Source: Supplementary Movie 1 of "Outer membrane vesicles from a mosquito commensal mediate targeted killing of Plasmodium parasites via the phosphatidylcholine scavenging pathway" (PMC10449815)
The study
The authors purify OMVs, small vesicles released by the mosquito gut bacterium Serratia ureilytica Su_YN1, and test how they interact with malaria parasites, including the ookinete, a mosquito midgut stage.

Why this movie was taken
It is the control for a motility test. Plasmodium berghei ANKA ookinetes, cultured in vitro from the blood of infected mice, were incubated for 5 min without OMVs (PBS control), embedded in Matrigel and filmed live; a companion movie shows OMV-treated ookinetes. The file shows one transmitted-light view, with no fluorescence colour, between black side bars. Black arrows labelled "ookinete" mark four parasites in the first frame; other cells are unlabelled. The methods say ookinetes were monitored for 15 min, but no clock is printed and the frame interval and the real time covered by this file are not stated. A small scale bar at bottom right in the last frame is hard to read.

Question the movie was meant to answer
Do control ookinetes change position in Matrigel, and if so, how and how far?

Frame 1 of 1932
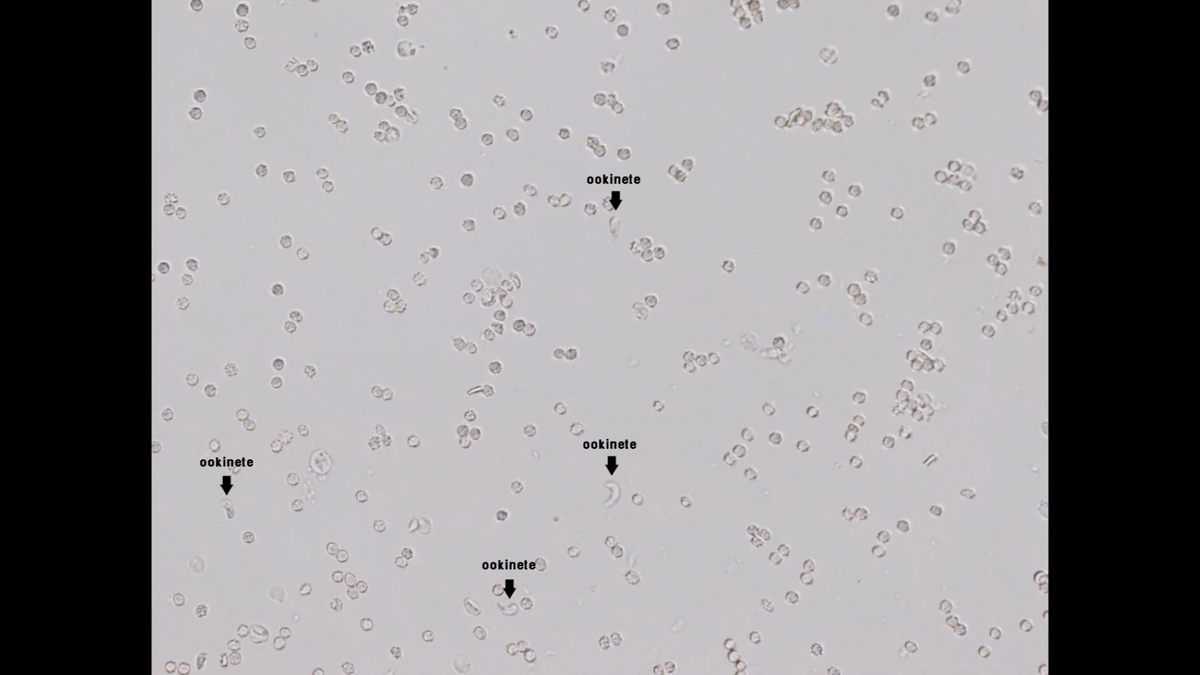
The malaria parasite is at its ookinete stage here: a polarised, motile cell that develops from the zygote and, in a mosquito, must leave the blood meal and cross the midgut epithelium. From other work, ookinetes have no cilia or flagella and do not crawl by changing shape. They glide: micronemes at the apical end secrete adhesins such as CTRP, and an actin–myosin A motor anchored in the inner membrane complex drives these rearward, pushing the cell forward. The curved body supported by subpellicular microtubules tends to turn this into a corkscrew path in a 3D gel. Matrigel supplies the grip, and these PBS-treated parasites set the baseline against which OMV effects will be judged.

The four marked ookinetes are dispersed singly among mouse blood cells. Two show the clear crescent of a mature ookinete, one lying against erythrocytes; the upper one looks straighter, perhaps because it is rotated, with darker grains at one end that are probably hemozoin. Most neighbours are erythrocytes, many of them crenated, and the larger pale cells may be leukocytes or undeveloped parasite stages. Erythrocytes cannot propel themselves, so they will serve as landmarks separating gliding from drift. One frame shows mature form, not yet motility.

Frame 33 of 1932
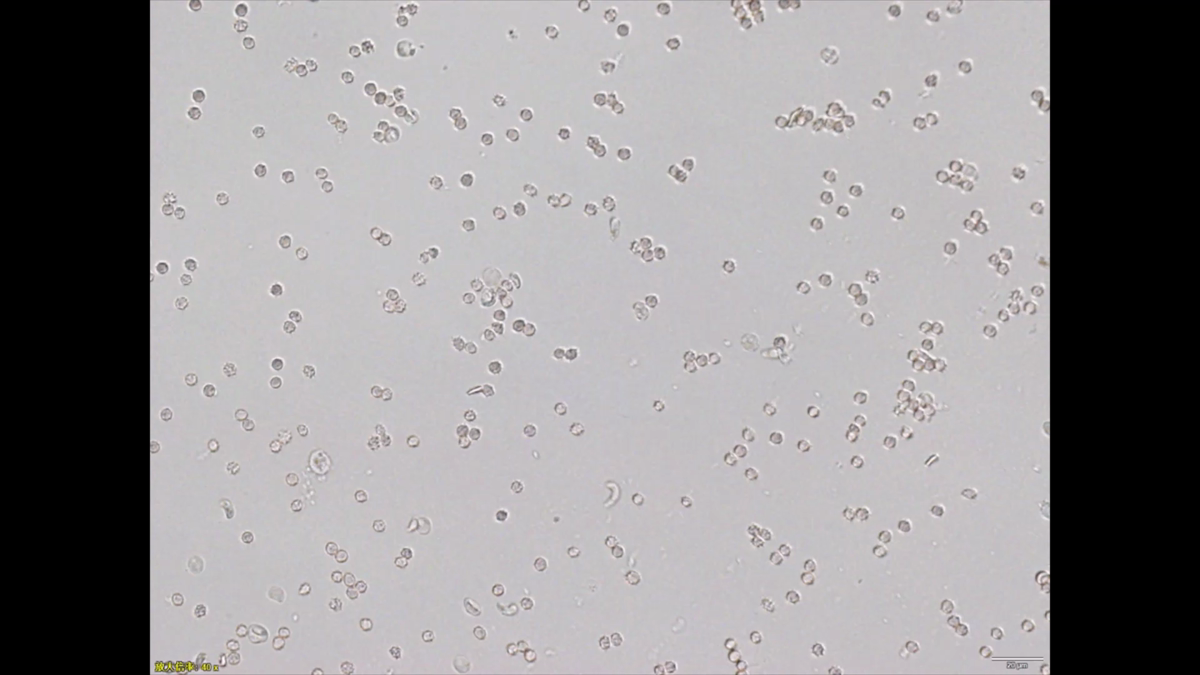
The ookinetes cannot be judged for gliding yet, because the labelled opening is one held picture and at most four live frames have passed. All four marked parasites keep their places beside the same erythrocytes, and their curvature and orientation are essentially unchanged. The slight outward shift of cells toward the edges affects erythrocytes and parasites alike, so it is a small change in image scale and not locomotion.

The 20 µm scale bar makes the free crescent about 12 µm long, as expected for a mature *P. berghei* ookinete. In other Matrigel assays, wild-type ookinetes average about 6–7 µm/min (PMC2742896, PMC3402405), so a minute of steady gliding should carry a parasite half a body length from its neighbours. This stillness therefore says nothing about whether the motor is active. The erythrocytes keep a fixed spacing, which suggests the gel holds passive cells firmly and makes them good landmarks.

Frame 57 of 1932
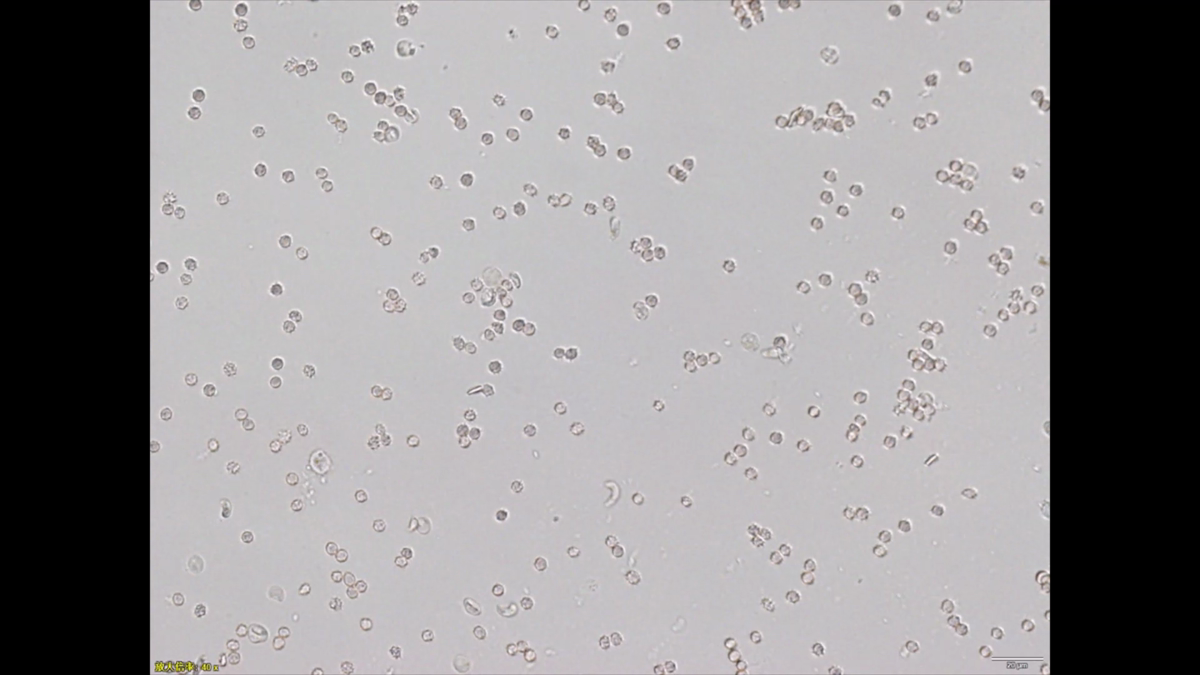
Three of the marked ookinetes are starting to turn, although none has travelled. The pigmented one nearest the field edge turns most: its long axis swings by roughly 20° and its darker end rounds up, as if the body were beginning to tilt into the depth of the gel. The free crescent has rotated by only about 5° and the crescent between erythrocytes by about 6°, with a slightly fuller profile. The upper parasite is unchanged. The erythrocytes hold their pattern, so the turning is not gel drift.

An unlabelled, elongated cell near the field corner fades and slips toward the edge, and is probably a fifth parasite already on the move.

In a stiff, curved cell, a change of heading or tilt without advance most likely means the motor is already working. Turning on the spot is one of the motility patterns described for ookinetes (reviewed in PMC4286792). This stretch is only 24 of 1932 frames, so missing net travel is no surprise.

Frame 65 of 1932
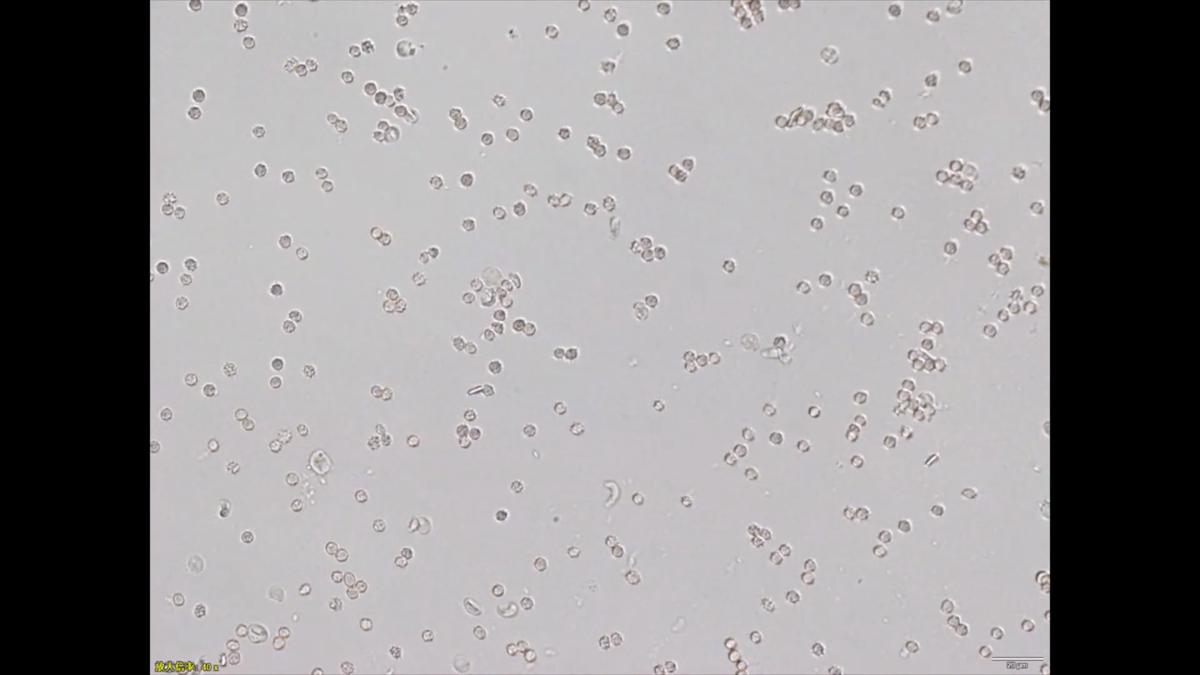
The pigmented ookinete near the field edge keeps tilting: its projected length has dropped from about 9 to 8.5 µm and its long axis has swung a further 14° or so, while nearby erythrocytes keep their form. A rigid body that shortens like this is probably turning one end up or down in the gel.

The free crescent has rotated another few degrees in the same direction as before. It keeps its length and curvature and its distance to the nearest erythrocyte, so the whole crescent is swinging in the plane of view; a roll about its long axis would flatten the curve. The step is small on its own, but it continues an earlier trend.

The other two marked parasites hold their places and none has clearly travelled. The motor is probably working without yet yielding net forward movement, perhaps because grip on the Matrigel is incomplete or because the cell is sliding along its own curve.

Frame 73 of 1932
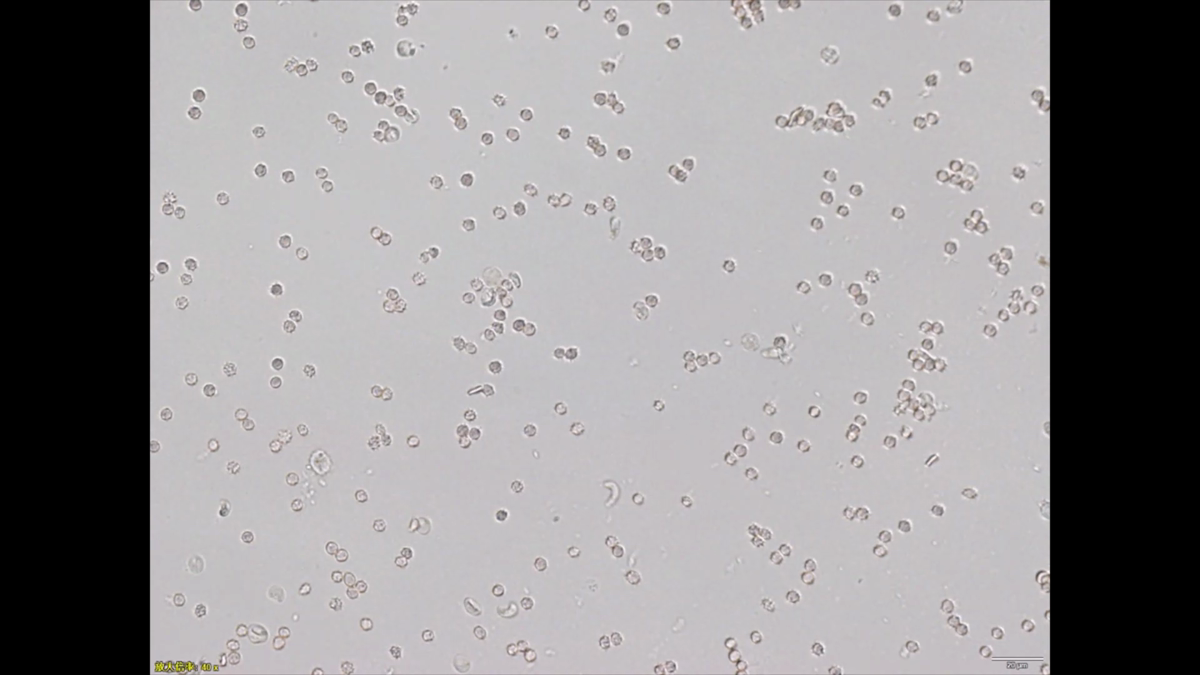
The ookinetes change little over these eight frames, and none travels. The free crescent creeps a few degrees further in the same direction and keeps its curve and its gap to the nearest erythrocyte. This step is near the limit of what can be resolved, but together with the earlier ones it makes a steady swing of about 13° since live filming began, so a slow in-plane turn is the best reading. The pigmented parasite near the field edge stays foreshortened at about 8.5 µm, holding the tilt it had gained. The crescent between erythrocytes and the upper parasite show no clear change, among neighbours that are equally fixed.

The crescents keep their mature form, so the cells look intact. So short a stretch without advance cannot separate pausing from gliding too slowly to register. The continuing turn argues against an inactive motor, at least in the free crescent.

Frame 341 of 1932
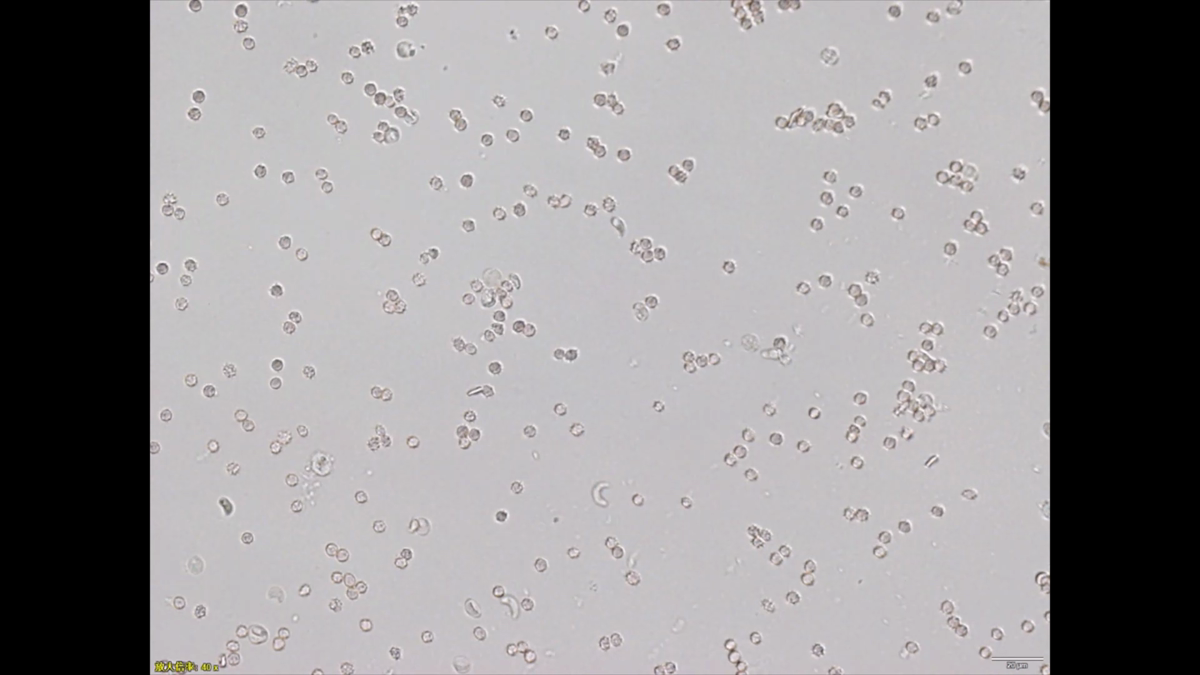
The ookinetes are now turning strongly, so their gliding motor is probably working. The free crescent has swept about half a turn in the plane of view: its bulge faced the nearest erythrocyte, swung smoothly through an arch, and now points away. It stayed fully curved and about 12 µm long all the way, so it did not roll over its long axis, which would have shown a straight profile midway. Its centre moved about 5 µm along an arc, as if the cell were sliding along its own curve.

The crescent between erythrocytes turns the same way by more than a quarter turn and now touches one of them. The pigmented parasite near the edge stood nearly end-on, as a round profile, for much of the interval and has laid itself down again. The upper parasite now lies obliquely, with a shorter, darker profile. Neighbouring erythrocytes kept their spacing, which argues against drift or gel flow.

Circling with little net travel is probably gliding confined to a tight loop. Stationary rotation has been described for ookinetes before (reviewed in PMC4286792).

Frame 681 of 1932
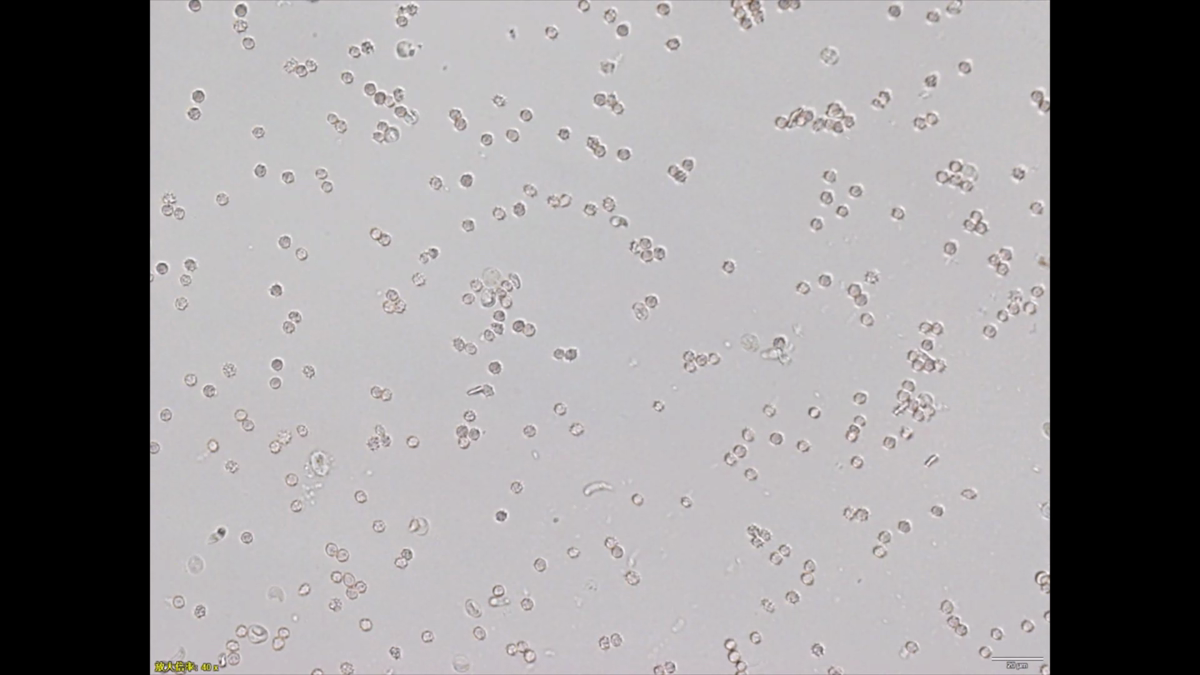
One parasite now translocates while another circles. The pigmented ookinete near the field edge has moved about 12 µm, roughly one body length, toward a level beside an erythrocyte that has not moved. Neighbouring erythrocytes keep their spacing, so drift or gel flow cannot explain this. Its pale, tapered end faces the travel direction, which would fit a leading apical end, but shading in these cells also changes with depth, so the polarity is tentative.

The free crescent continues its loop in the same direction through most of a further turn. It completes its first full circle near frame 520, when it is back within about 1 µm of where live filming found it, and ends as a flatter arch. A cell sliding along its own curve would do this. The crescent between erythrocytes has moved 4–5 µm and lies sideways and foreshortened beneath one of them, while the upper parasite tilts until it looks compact.

These control cells share active turning but differ in net advance. Closed circling shows that poor travel need not mean a weak motor: a helical glider whose forward step is near zero goes round in place.

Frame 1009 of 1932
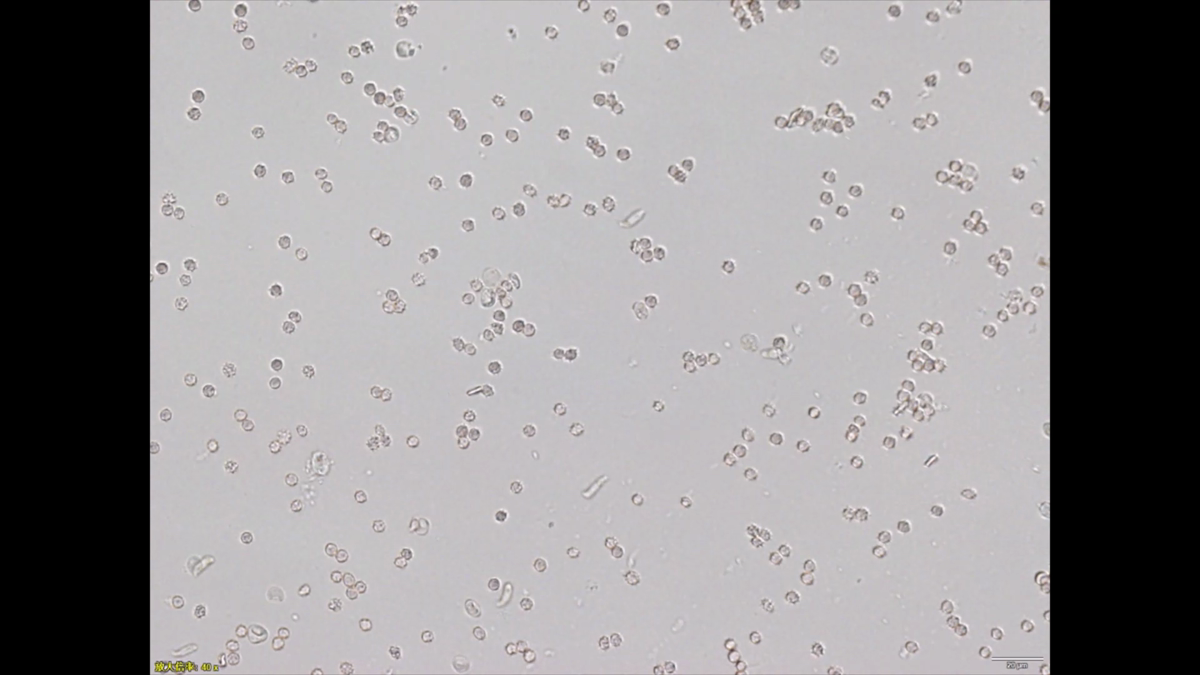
The parasites keep moving, and one pushes on its surroundings. The crescent between erythrocytes tips end-on and then swings upright against the erythrocyte above it; between frames 700 and 760 that cell shifts about 3 µm and stays there, while its other neighbour does not move. Drift would have moved both, so the turning parasite probably displaced it. A touching erythrocyte is therefore not always a fixed landmark. The crescent then turns further and ends nearly upright.

The pigmented ookinete advances another 13 µm or so, in the direction its pale end pointed, and slides along a large, pale, round cell. It now looks pale itself, so its earlier darkness partly reflected tilt or depth and not only hemozoin.

The upper parasite first stands almost end-on as a round profile, then levels out into an oblique rod about 12 µm long, its centre 5–6 µm away. The free crescent stops circling and slowly flattens to a nearly straight profile about 13 µm long without travelling far. A stiff, curved cell seen straight must have rolled about its long axis, so it now turns in a different way from its earlier in-plane loop.

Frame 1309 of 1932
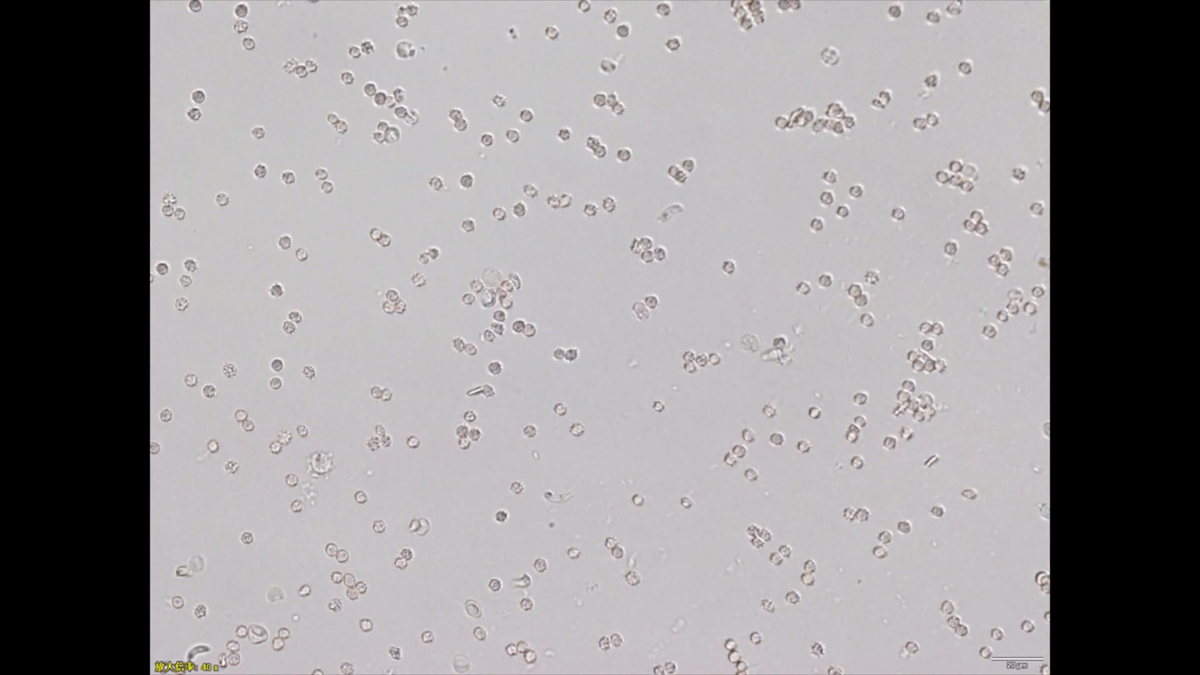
The ookinetes now glide with what looks like the corkscrew itself. The free crescent and the upper parasite each lie about 15 µm, more than a body length, from their former sites. They went in nearly opposite directions past erythrocytes that kept their spacing, so each cell propels itself.

The upper parasite arches to one side near frame 1150, to the opposite side near 1230, and back to the first side by 1309, advancing about 8 µm meanwhile. The free crescent likewise flips its bulge from one side to the other and back while it advances. Alternating curvature with steady advance is what a rigid, bent cell shows when it rolls as its motor pulls adhesins rearward, and it fits about one full corkscrew turn per cell. A flat view cannot give the handedness; in other Matrigel work the helix is mostly left-handed (PMC4286792).

The crescent between erythrocytes has shifted about 9 µm and looks short, probably tilted into depth, while both neighbours stayed put. The pigmented parasite has slid past the pale, round cell to its far side, about 9 µm on.

Circling and advancing are thus states of the same cell: the free crescent switched between them.

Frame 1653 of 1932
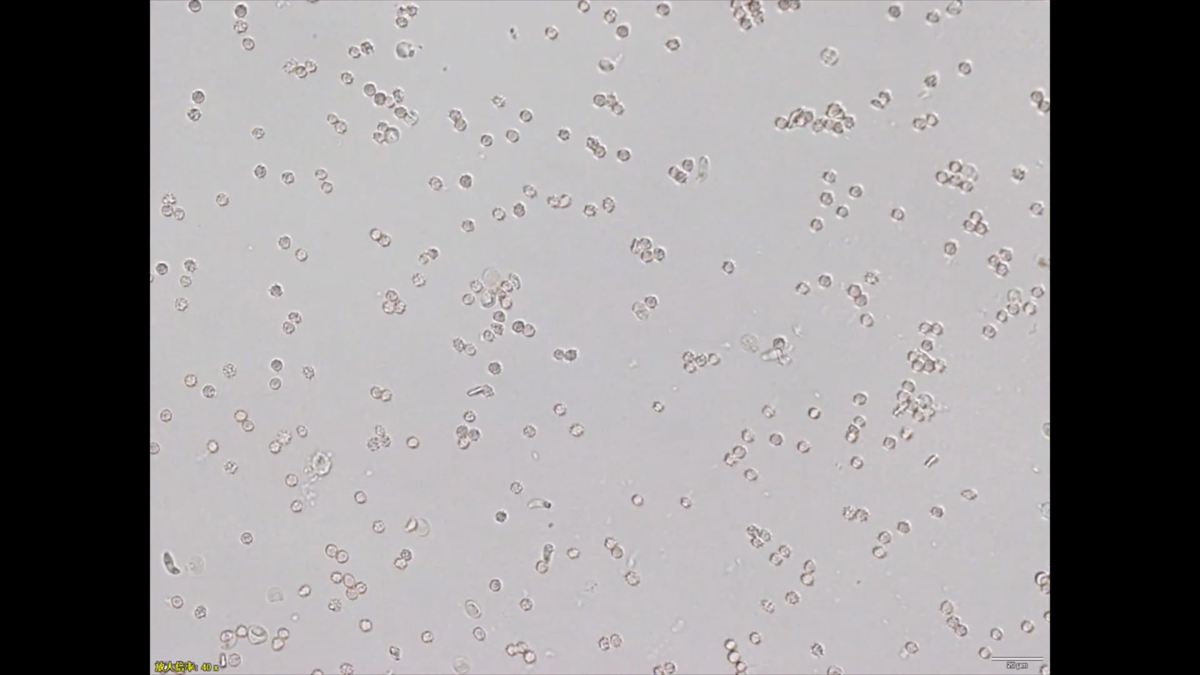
The control ookinetes keep gliding, and they now squeeze past and move other cells. The crescent once lodged between erythrocytes has left both and advanced about 15 µm. On the way its front bent around a further erythrocyte and the body passed across it, displacing that cell by about 2 µm; as the parasite slid off, the cell moved part of the way back, as if the gel were elastic.

The upper parasite has travelled furthest, about 21 µm or roughly two body lengths, turning around a small cluster of erythrocytes to stand upright beside it. Its brownish, grain-bearing end trails, consistent with a leading apical end. The free crescent has shifted only 6–8 µm, because it dipped, swung aside and then resumed its heading. Its dark end is first at the front and later at the rear, so darkness there reports tilt or depth better than polarity. Late on it changes from straight to curved with little advance, as rolling would produce.

The pigmented parasite has swung upright and moved about 5 µm clear of the pale, round cell. The separate, unmarked crescent near the corner has glided into a group of erythrocytes and shoved one by about 4–5 µm.

